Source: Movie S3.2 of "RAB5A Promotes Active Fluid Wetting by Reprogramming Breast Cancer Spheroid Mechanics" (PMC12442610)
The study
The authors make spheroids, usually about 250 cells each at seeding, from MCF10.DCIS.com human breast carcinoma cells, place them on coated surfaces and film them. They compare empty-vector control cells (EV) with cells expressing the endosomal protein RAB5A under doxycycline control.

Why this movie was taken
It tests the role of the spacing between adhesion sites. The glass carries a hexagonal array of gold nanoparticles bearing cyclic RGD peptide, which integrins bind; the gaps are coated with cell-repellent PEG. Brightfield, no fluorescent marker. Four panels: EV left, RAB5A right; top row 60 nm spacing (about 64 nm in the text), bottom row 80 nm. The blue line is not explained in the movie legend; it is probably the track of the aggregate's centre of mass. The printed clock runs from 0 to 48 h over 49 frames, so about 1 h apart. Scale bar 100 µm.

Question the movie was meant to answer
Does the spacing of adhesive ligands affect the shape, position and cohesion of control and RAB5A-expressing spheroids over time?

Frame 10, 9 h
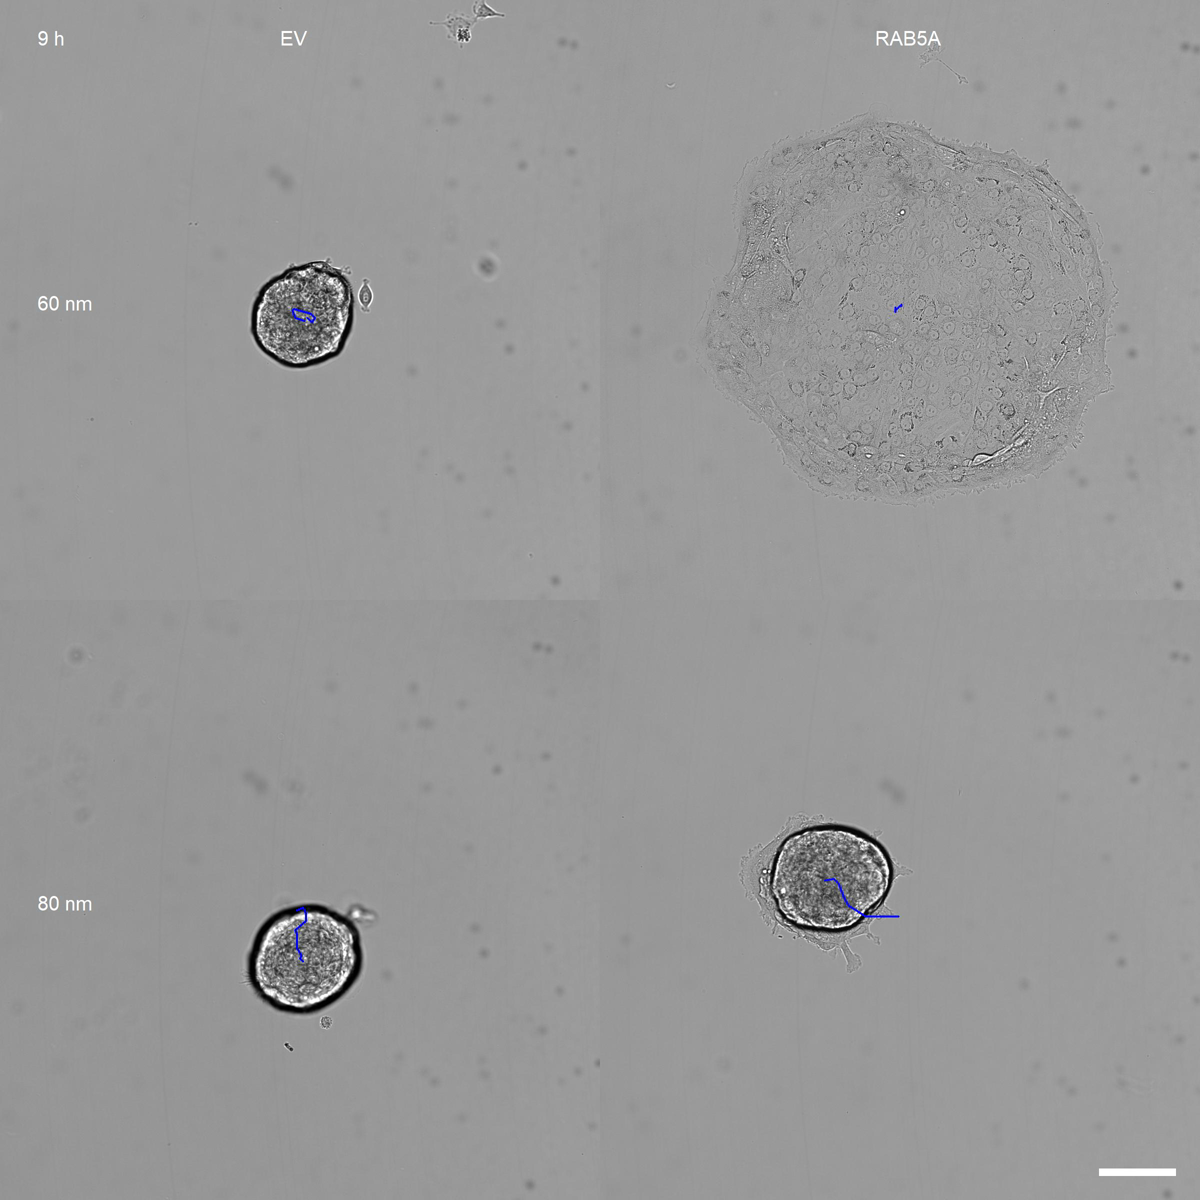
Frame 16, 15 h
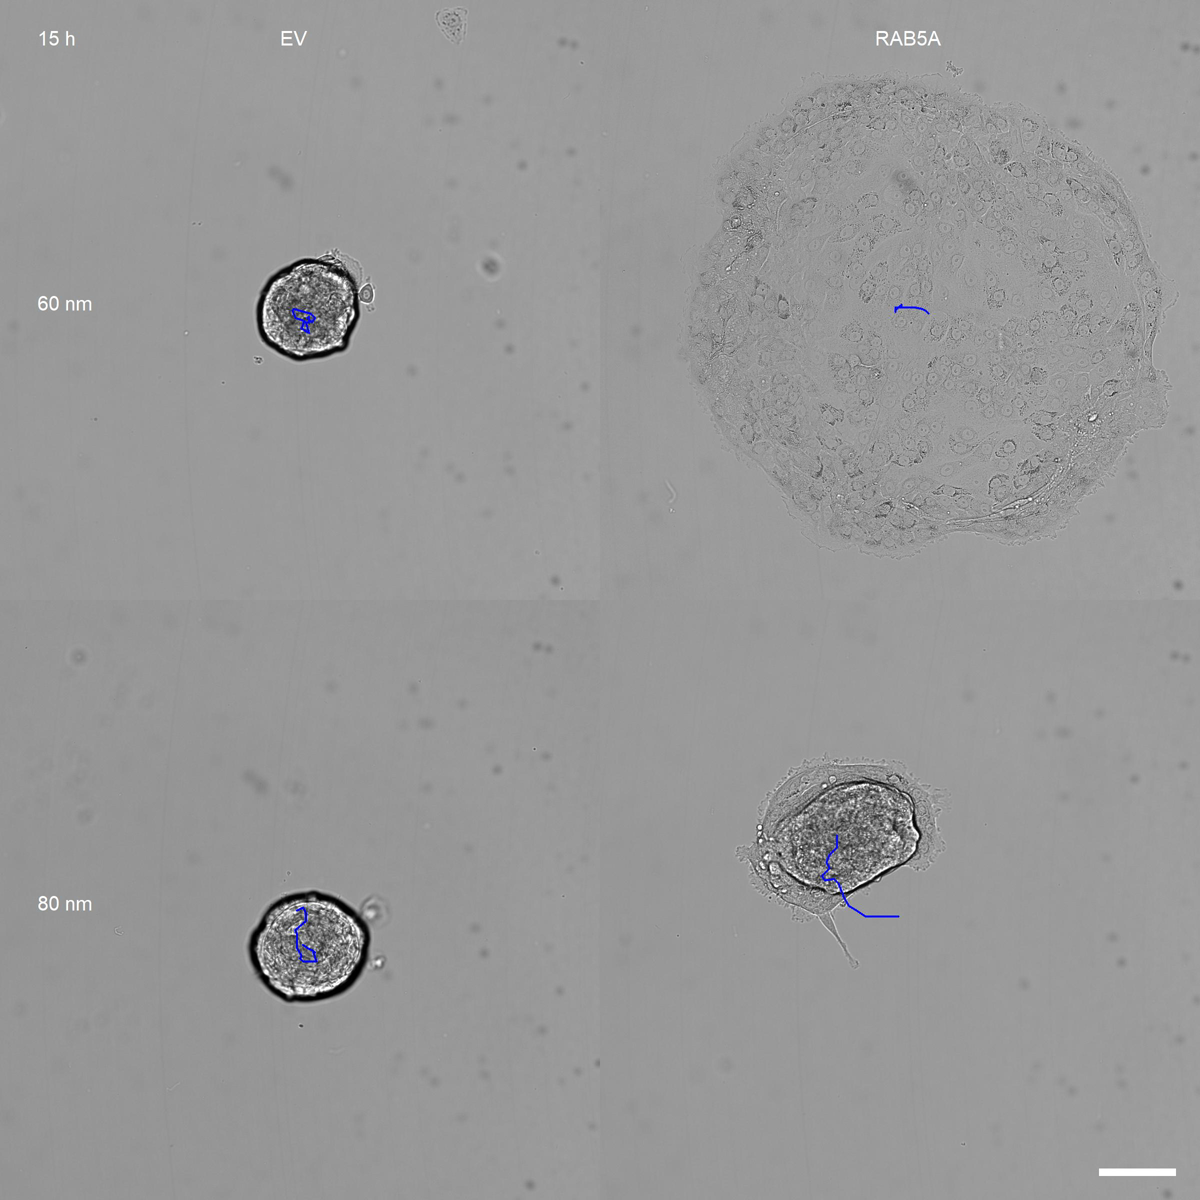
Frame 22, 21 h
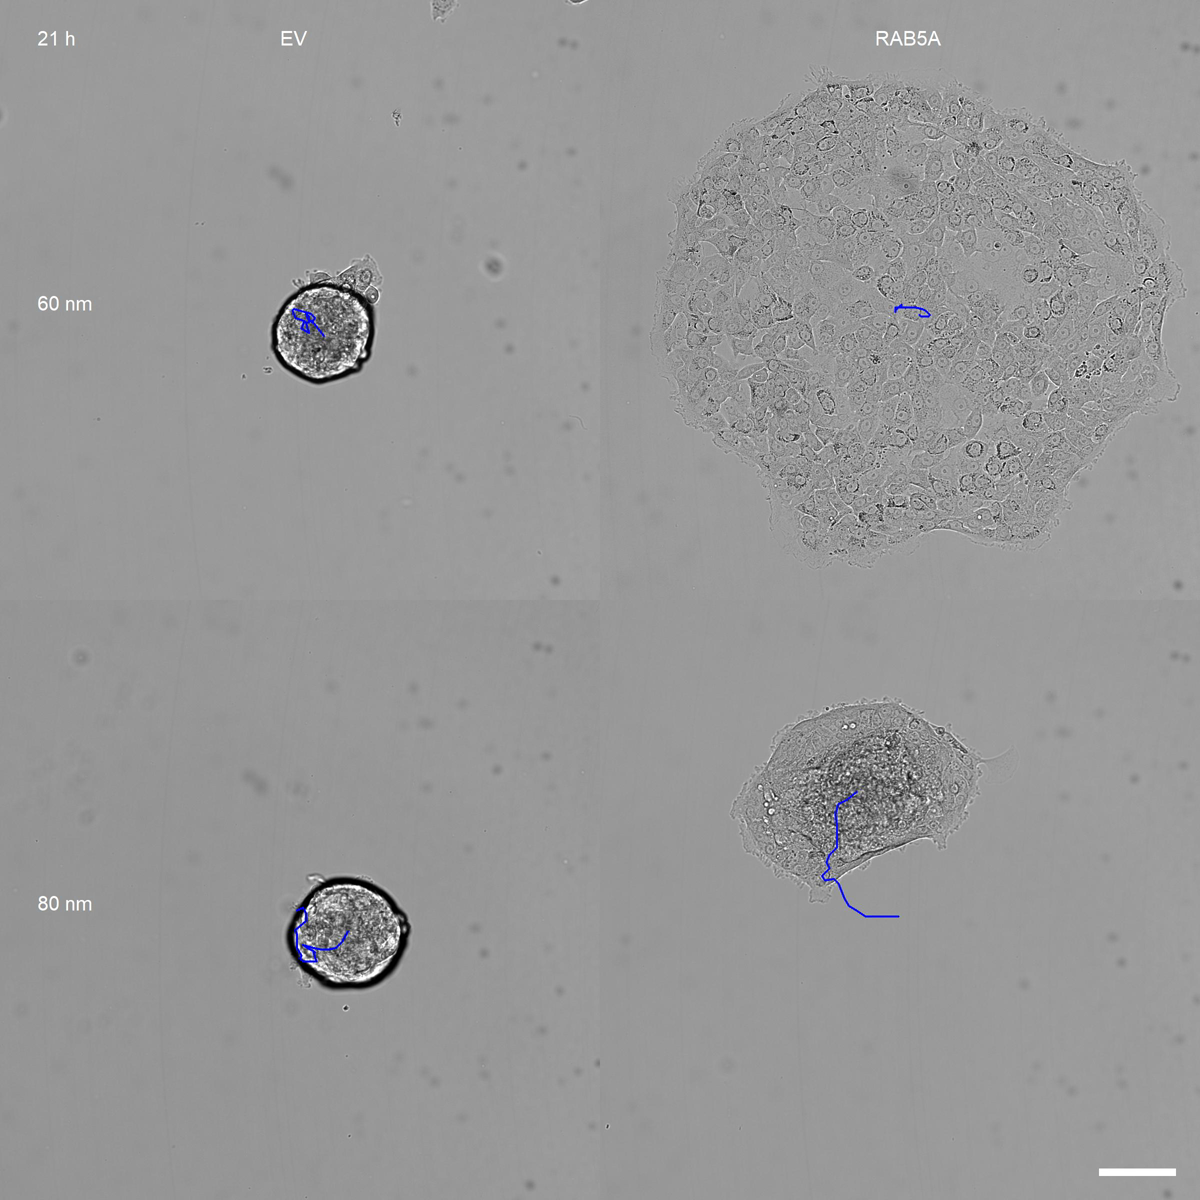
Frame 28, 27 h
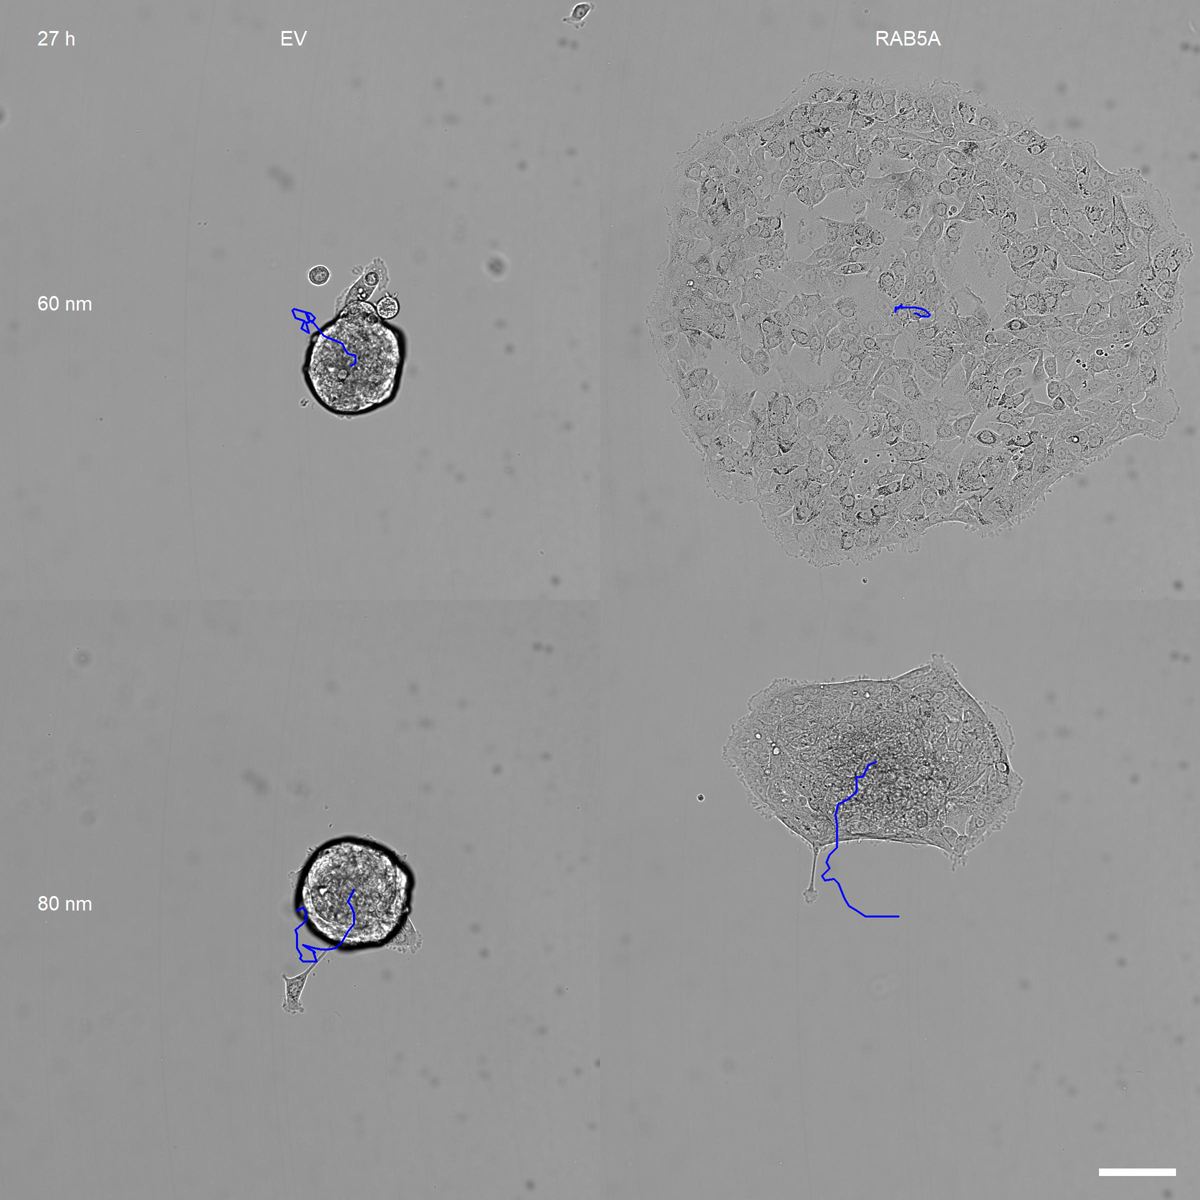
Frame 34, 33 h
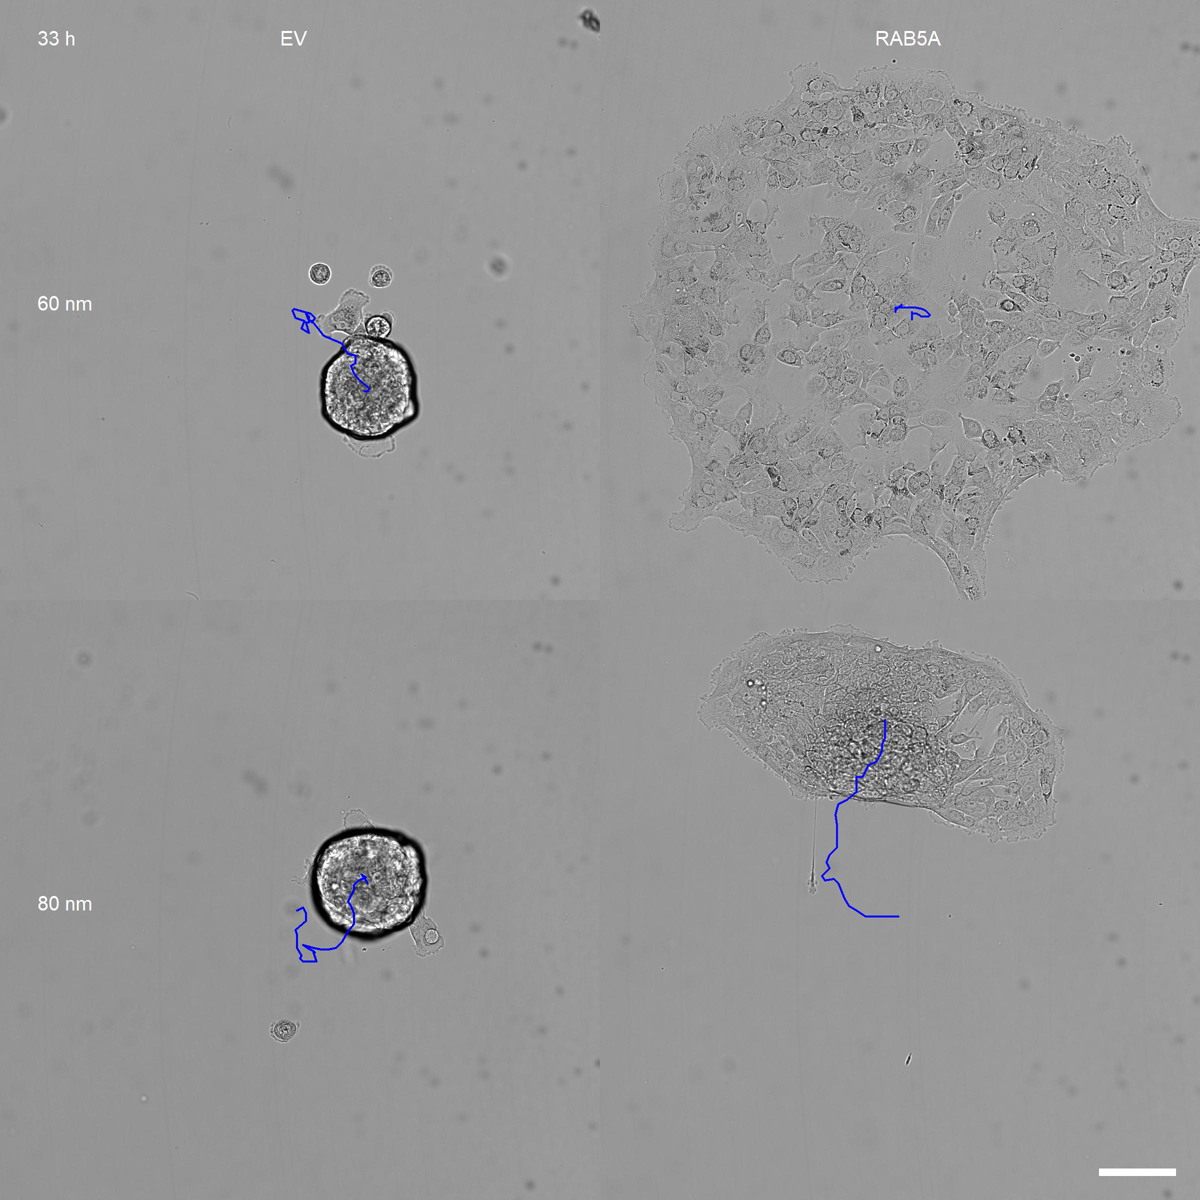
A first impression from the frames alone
Intermediate ligand spacing turns a spreading aggregate into a travelling, keratocyte-like body. Seen: the aggregate becomes wider across its path than along it. It carries a broad frilled lamella ahead and laterally, and a dense mound against a smooth, slightly concave rear edge. Its centre keeps moving the same general way from about 13 to 36 h. The 60 nm RAB5A sheet spreads on all sides and its centre barely moves. Known: partially wetting aggregates and keratocytes can move with this layout. Inference: RAB5A with marginal adhesion may sit near a wetting transition, where tension breaks symmetry and the whole tissue crawls. RAB5A would then promote collective locomotion of an intact aggregate as well as spreading.

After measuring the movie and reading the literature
A tumour cell cluster crawls, then widens
On widely spaced adhesion sites, one RAB5A-expressing breast cancer cell cluster moved about 0.3 mm and took on a wide, front-heavy shape late, after most of its journey; control clusters also moved, and the paper already plots the movement but not the shape.

A cell cluster on an adhesive surface can stay round, spread like a wet drop, or hold together and crawl. One of one RAB5A cluster filmed at 80 nm spacing crawled. What cannot be tested here comes first: there is no spacing map, no actin, myosin or force image on these surfaces, and no view of replicate shapes. The cause of the movement is therefore inference.

The travel is real. Between 12 and 36 h the core moved 192 µm along a 200 µm path. The front and the rear both advanced, the rear by 223 µm by 33 h. A tether tip stuck to the surface stayed nearly still, with modest match quality, which argues against drift. The 60 nm RAB5A sheet's core shifted 24 µm.

The keratocyte-like layout is real but late. Measured along its path, the body was about as wide as long until 24 h. It reached 1.67 at 30 h and 1.82 at 33 h, with about 64% of its area ahead of the core. By then it had been moving at 8 to 11 µm/h since 9 h, and it slowed slightly as the shape formed. The layout therefore did not start the travel. The panel cuts off the front from frame 37, the right flank opens holes from about frame 31, and later progress is slower.

The wider interpretation loses ground to the controls. Two of two EV clusters moved 128 and 136 µm in the same 24 h, reaching similar speeds for hours without the wide shape. Plotted EV tracks at 64 nm reach about 300 µm. RAB5A is not needed for travel, and at 64 nm it goes with full spreading and less travel. Weak adhesion leaving a cohesive, partly spread cluster is still the best account. A local ligand gradient remains possible: of about five long RAB5A 80 nm tracks, three go right, one up and one down, and many others stay near their start.

The paper has the main result. It states that RAB5A clusters migrate collectively at 80 nm and are more motile at large spacing. Fig. 3h shows this cluster at 20 h and Fig. 3j plots its track. Four other movies, on uniform coatings, show no such body.

Related theory weighs traction against contraction in cohesive clusters. Aggregates described as giant keratocytes are a recalled precedent that I could not open. What is left is an undescribed late shape in one cluster. Scoring the same front-rear measure in the authors' other 80 nm movies would settle whether it is general.

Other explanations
1. Travel general to weakly attached aggregates, independent of RAB5A. For: 2 of 2 EV aggregates move 128 and 136 µm in 24 h and reach 7-10 µm/h for hours without the wide shape; EV 64 nm tracks reach about 300 µm. Against as full account: EV paths are shorter and rounder. Probably explains much of the travel, about 0.5; compatible with the main explanation. 2. Uneven or graded ligand steering the aggregate. For: no spacing map; 3 of 5 long tracks go right. Against: other long tracks go up and down. About 0.25. 3. Drift, flow or tilt. Against: stuck tether tip and cells stay put, varied directions. About 0.03 for 12-36 h; the first leftward 100 µm, while the body is round, could include flow or tilt. 4. One-sided spreading mistaken for travel. Against: rear advances 223 µm by 33 h. Under 0.05 before 33 h, higher later as cohesion fails on the right and movement slows.

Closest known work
PMC12442610 (source, opened): nearest; same aggregate, same 80 nm motility result. Left as new: only the late wide, front-heavy shape, in 1 aggregate. PMC8786814 (opened, passages): theory of finite cohesive clusters where traction and contractility compete; differs in using a stiffness gradient and ignoring boundary deformation. PMC3954836 (opened, passages): HeLa collective migration on 57 nm RGD gold patterns, less collective than on uniform gold; same surface type, no travelling aggregate or 80 nm. Recalled lead, not read: Beaune and colleagues, about 2018, aggregates migrating as giant keratocytes and running spheroids; title search did not find it. If recalled correctly, the shape is a known kind.

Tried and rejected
Stage drift, one-sided spreading before 33 h. A looser mask gave an area split above/below the core of 0.47-0.54 up to 36 h, showing no clear front excess; the tighter mask with path direction shows one only at 27-33 h. The earlier axis ratio of 1.3-1.5 at 12-24 h was rejected as evidence of width across the path: the long axis was oblique and across/along was about 1. EV 60 nm axis ratios above 1.3 late include left-behind cells. The front-rear measure is meaningless for the nearly stationary 60 nm sheet, where it scatters 0.14-0.76. Shape after 36 h rejected (clipped). A check printed nothing; repeated as a check.

